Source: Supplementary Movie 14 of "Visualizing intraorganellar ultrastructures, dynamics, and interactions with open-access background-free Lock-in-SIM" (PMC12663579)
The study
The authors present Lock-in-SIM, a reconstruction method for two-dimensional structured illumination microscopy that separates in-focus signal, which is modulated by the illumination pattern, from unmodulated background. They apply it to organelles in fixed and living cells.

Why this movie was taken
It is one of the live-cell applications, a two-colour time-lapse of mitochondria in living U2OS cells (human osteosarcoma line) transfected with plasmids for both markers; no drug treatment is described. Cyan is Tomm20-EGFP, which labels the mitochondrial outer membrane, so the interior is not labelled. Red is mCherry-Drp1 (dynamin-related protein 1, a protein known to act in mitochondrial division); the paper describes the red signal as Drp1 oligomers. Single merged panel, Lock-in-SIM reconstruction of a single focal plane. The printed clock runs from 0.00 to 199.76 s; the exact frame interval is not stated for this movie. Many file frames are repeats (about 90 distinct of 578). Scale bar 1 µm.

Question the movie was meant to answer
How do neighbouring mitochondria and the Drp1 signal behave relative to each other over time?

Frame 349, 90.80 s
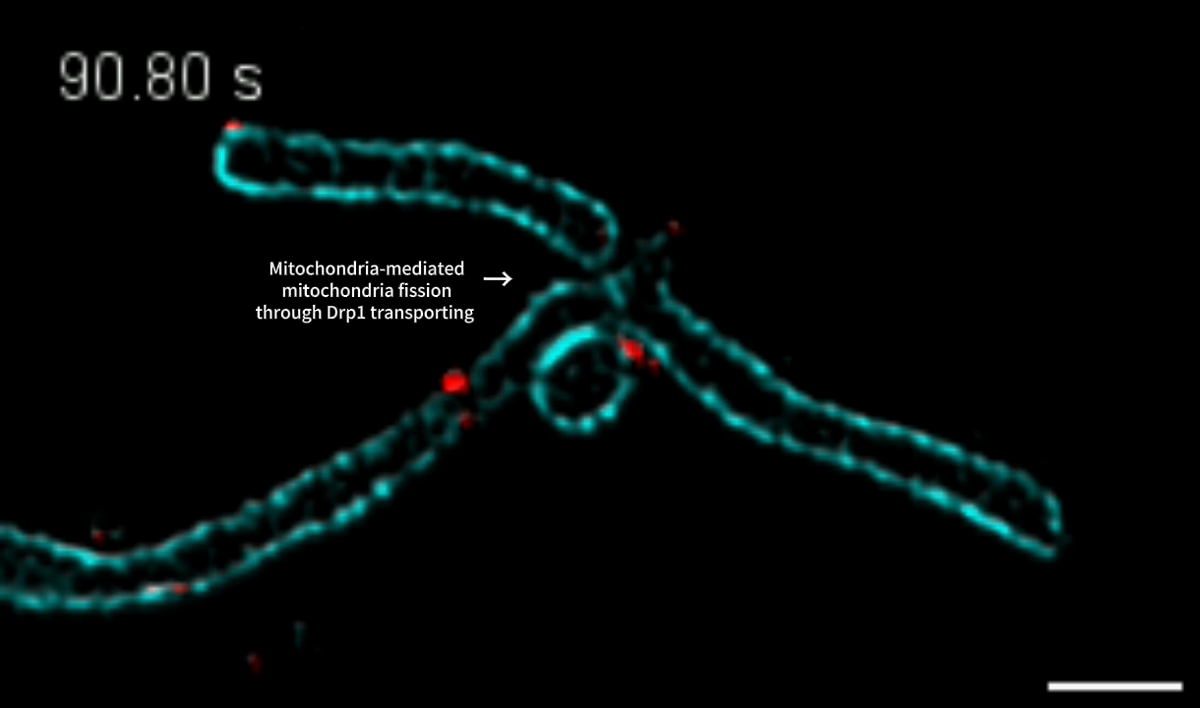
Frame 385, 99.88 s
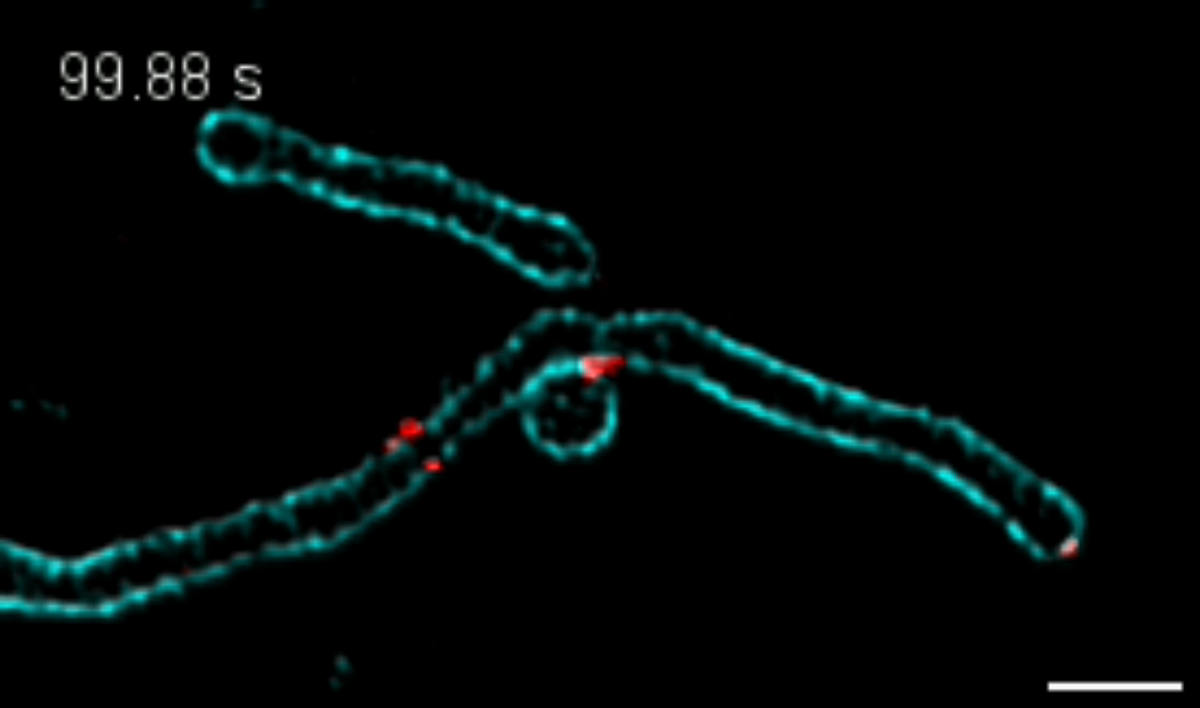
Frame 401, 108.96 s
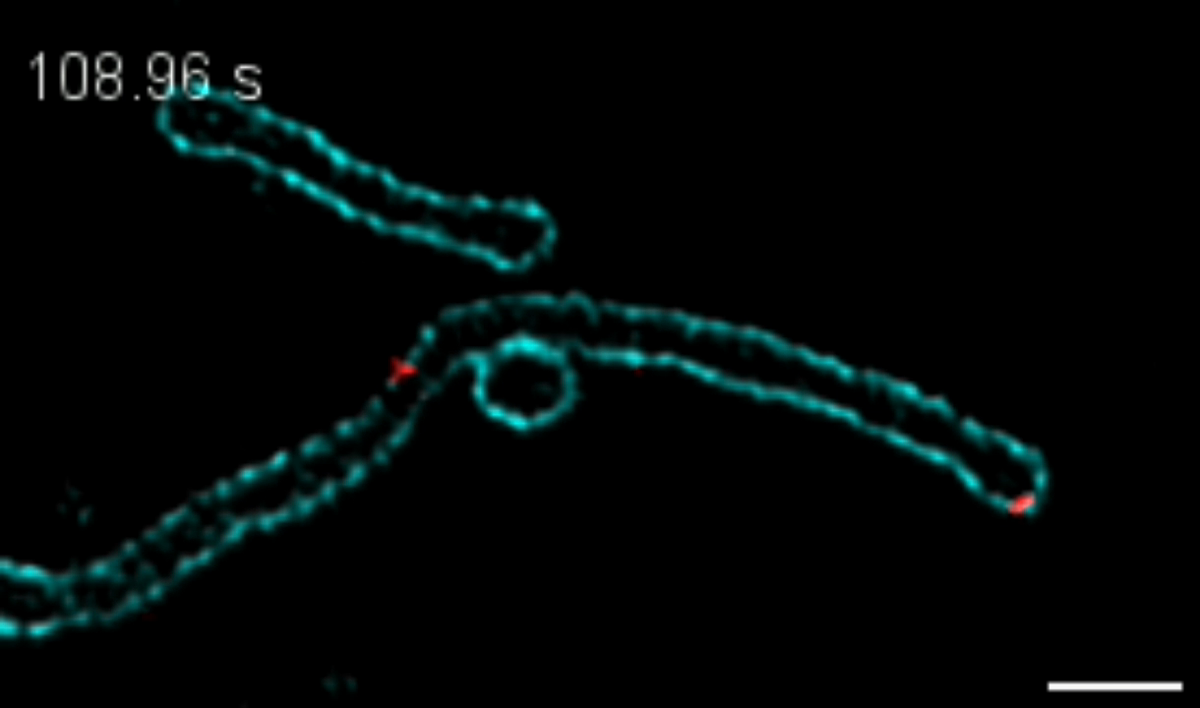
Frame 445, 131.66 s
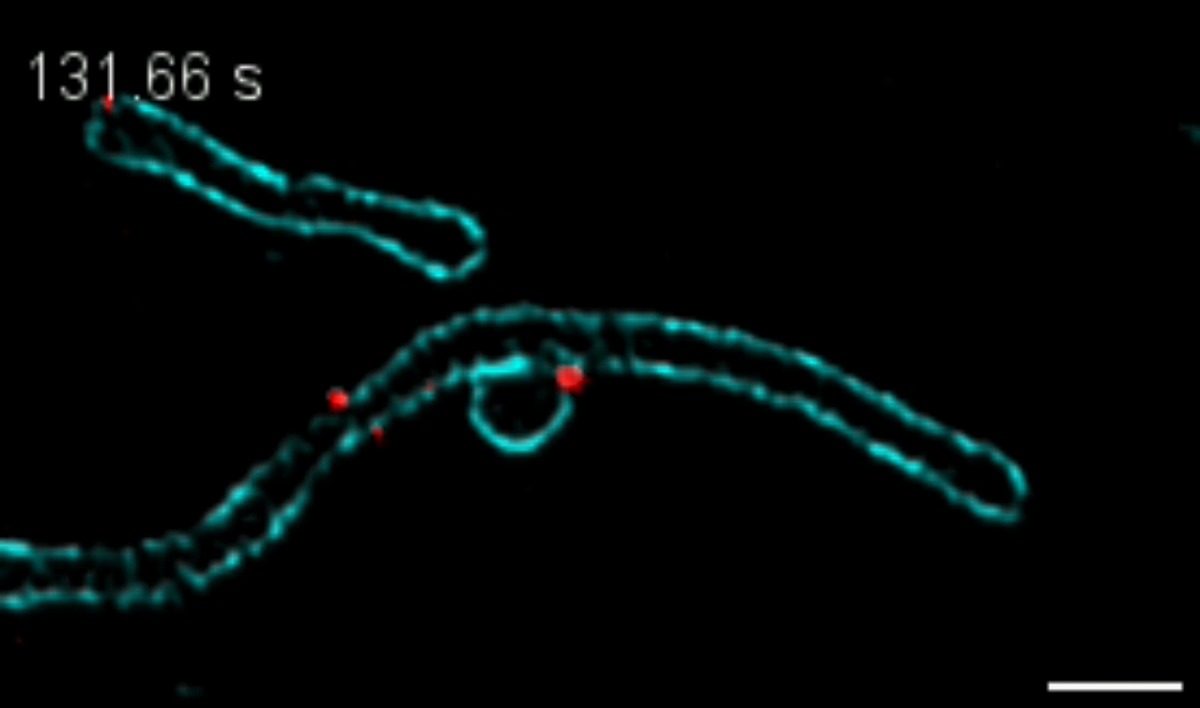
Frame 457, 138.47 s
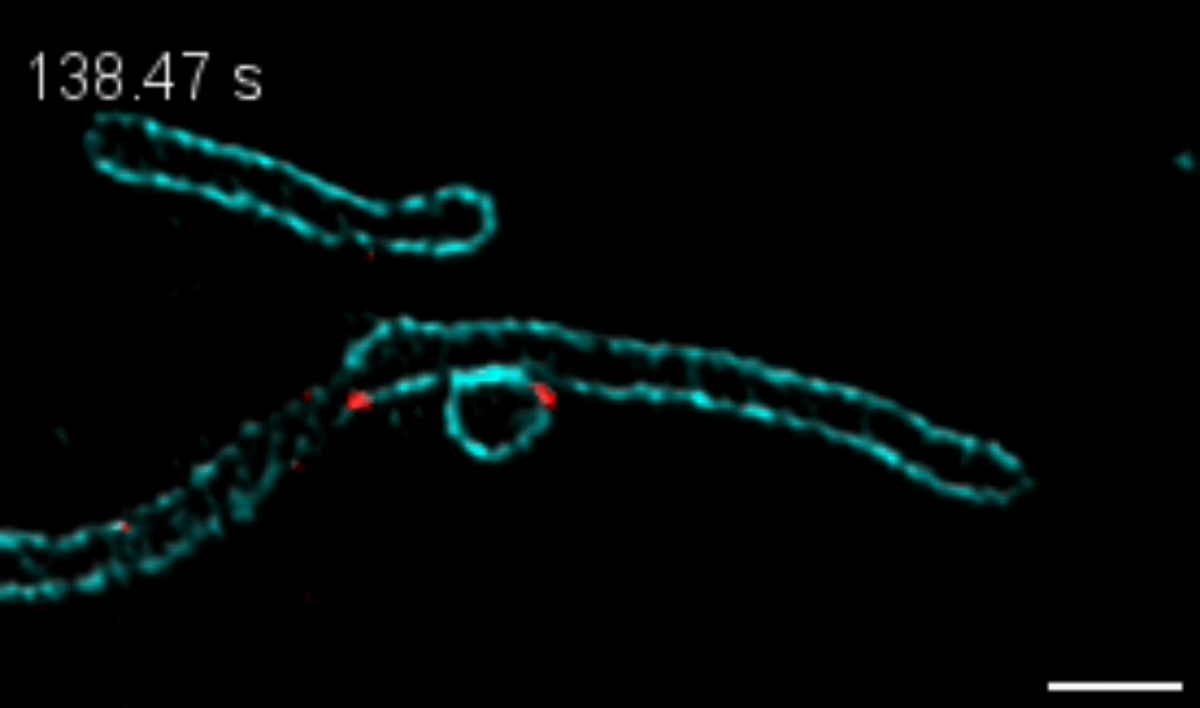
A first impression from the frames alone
Partner exchange: the pod and long arm become one outline within about 5 s of the upper arm leaving. Seen: at 84-86 s the pod still has a rounded tip beside the long arm, under the Drp1-marked taper of the upper arm. At 90.8 s the arm is clear with a closed end, while the long arm ends beside the pod in a faint spur. By 95.3 s both outer walls run from pod to long arm in one arc. A notch returns at 99.9 s, and the outline is smooth from about 102 s. Inference: a freshly released or remodelled end may fuse almost at once with a waiting neighbour, so one junction swaps partners. Known: fission and fusion machineries can share ER-linked sites, but a same-end swap within seconds is not explained by the background. Without an inner marker, close overlap could look similar.

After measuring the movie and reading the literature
Mitochondrial branch swap: likely join first, cut second
In one filmed event, a mitochondrial branch is cut off while a visiting mitochondrion ends up drawn as one continuous tube with the part left behind, and the two outlines already look open to each other at least 14 seconds before the cut branch lets go, which suggests joining before cutting, although no test of shared contents was possible.

The decisive tests cannot be run: there is no marker inside the mitochondria and only one focal plane, so membrane fusion is inferred. This is 1 event in 1 movie, and the one other assisted division I could follow (Movie 13) does not repeat it (0 of 1).

The movie follows two mitochondria marked on their outer membrane, with Drp1, the protein that helps cut mitochondria, in red. The first reader saw an upper arm leave a junction and, within about 5 s, the tip of the second mitochondrion (the pod) become one outline with the long arm left behind.

The end result is real. At 95 s the two walls run from pod to long arm in one arc. A notch shows at 99.9 s; the outline is smooth from 102 s and still one tube in 8 of 8 frames sampled later.

The order is probably wrong. I measured the brightest wall that a path from pod to long arm must cross, relative to nearby walls. In 11 of 11 time points from 65.8 to 88.5 s, before the arm let go, it was 0.13-0.35, near the settled tube after 102 s (0.05-0.26). Bodies that merely touch gave 0.94-1.96 in 15 of 15 time points for the round body, and 1.24-1.36 in 2 of 2 for the returning upper arm. By eye the walls are clearly continuous by 75-77 s, about 14 s before departure.

Several values go against this. The start of the opening is not sharp: 0.23 at 61.3 s but 0.61 at 63.6 s. A faint wall returns at 90.8-93.1 s (0.31-0.38) and the notch reaches 0.47 at 99.9 s. An intact arm is cleaner (0.00-0.10). Overlap with tilted end walls is not excluded.

The best account (about 0.6) is that the pod joined the side of the junction, making a three-way junction, and the Drp1-marked upper arm then separated. That Drp1 made the cut was not tested.

The paper prints these frames in Fig. 5g and Supplementary Fig. 36a but describes only contact, Drp1 transfer and division. Its scheme, Fig. 5h, ends with three separate mitochondria, unlike its last panel. Supplementary Figs. 34 and 35 show other examples.

The nearest known work, in the same cell line, finds tip-to-middle fusion commonest (63 of 85), at sites shared with the fission machinery (PMC9725753). What remains new is one junction followed through a swap. I score it a new case of a known kind.

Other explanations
1. Overlap, or docking with the end walls out of plane; true fusion at any time or never. For: dim broken walls around 66-75 s, spur at 90.8 s, notch at 99.9 s, single plane. Against: in-plane docking always shows a bright shared wall (17 of 17); smooth tube from 102 s to the end. About 0.22.
2. The first reader's order: arm cut, then the bare end fuses with the waiting pod within about 5 s; includes an early pore that breaks at 90.8 s and re-seals. For: wall, spur and disordered arm end at 90.8-93.1 s, smooth arc at 95.3 s. Against: 11 of 11 earlier time points already low, and clearly lower values come only from about 107 s. About 0.15.
3. Reconstruction, focus or saturation artefact, or a splice. Against: stable brightness, little saturation, regular clock. About 0.03.

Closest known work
Nearest: PMC9725753 (opened): human U2OS; fission and fusion recur at the same ER-linked nodes where Drp1 and Mfn1 converge; tip-to-middle fusion 63 of 85. Same: place, geometry, cell line. What is left as new: one junction followed by outer-membrane outline through a change of partner, with the order join-then-cut, in an event published as MMF.
PMC3359327 (opened): paired fusion-fission and fission-fusion at 15 s sampling in HeLa and MEF. Same: closely paired events. Differs: coarser, no wall order at one junction.
PMC3486901 (opened): tip-to-side fusion and fission as basic network reactions, which allow this exchange in principle. Differs: network model.
PMC10052876 (opened): SLC25A46 foci at tips and branches, at fission and fusion sites. Differs: no partner exchange in passages read.
PMC13364638 (not opened; abstract opening): Drp1 oligomers move along mitochondria and stall at preconstricted sites.

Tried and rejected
Dating the joining by eye from stills: rejected, the 84-86 s shoulder has no end wall behind it. First paths at 65.8-72.6 s were doubtful because they began where the pod wall is broken; redrawn further in, they gave 0.13-0.35. A sharp opening time: rejected, values reverse between 61.3 and 63.6 s. Movie 13 as a repeat: rejected. Fig. 5e and Supplementary Fig. 34 as further cases: not resolvable. Bleaching, saturation or repeated frames: rejected. Searches for the exact exchange found only component processes.

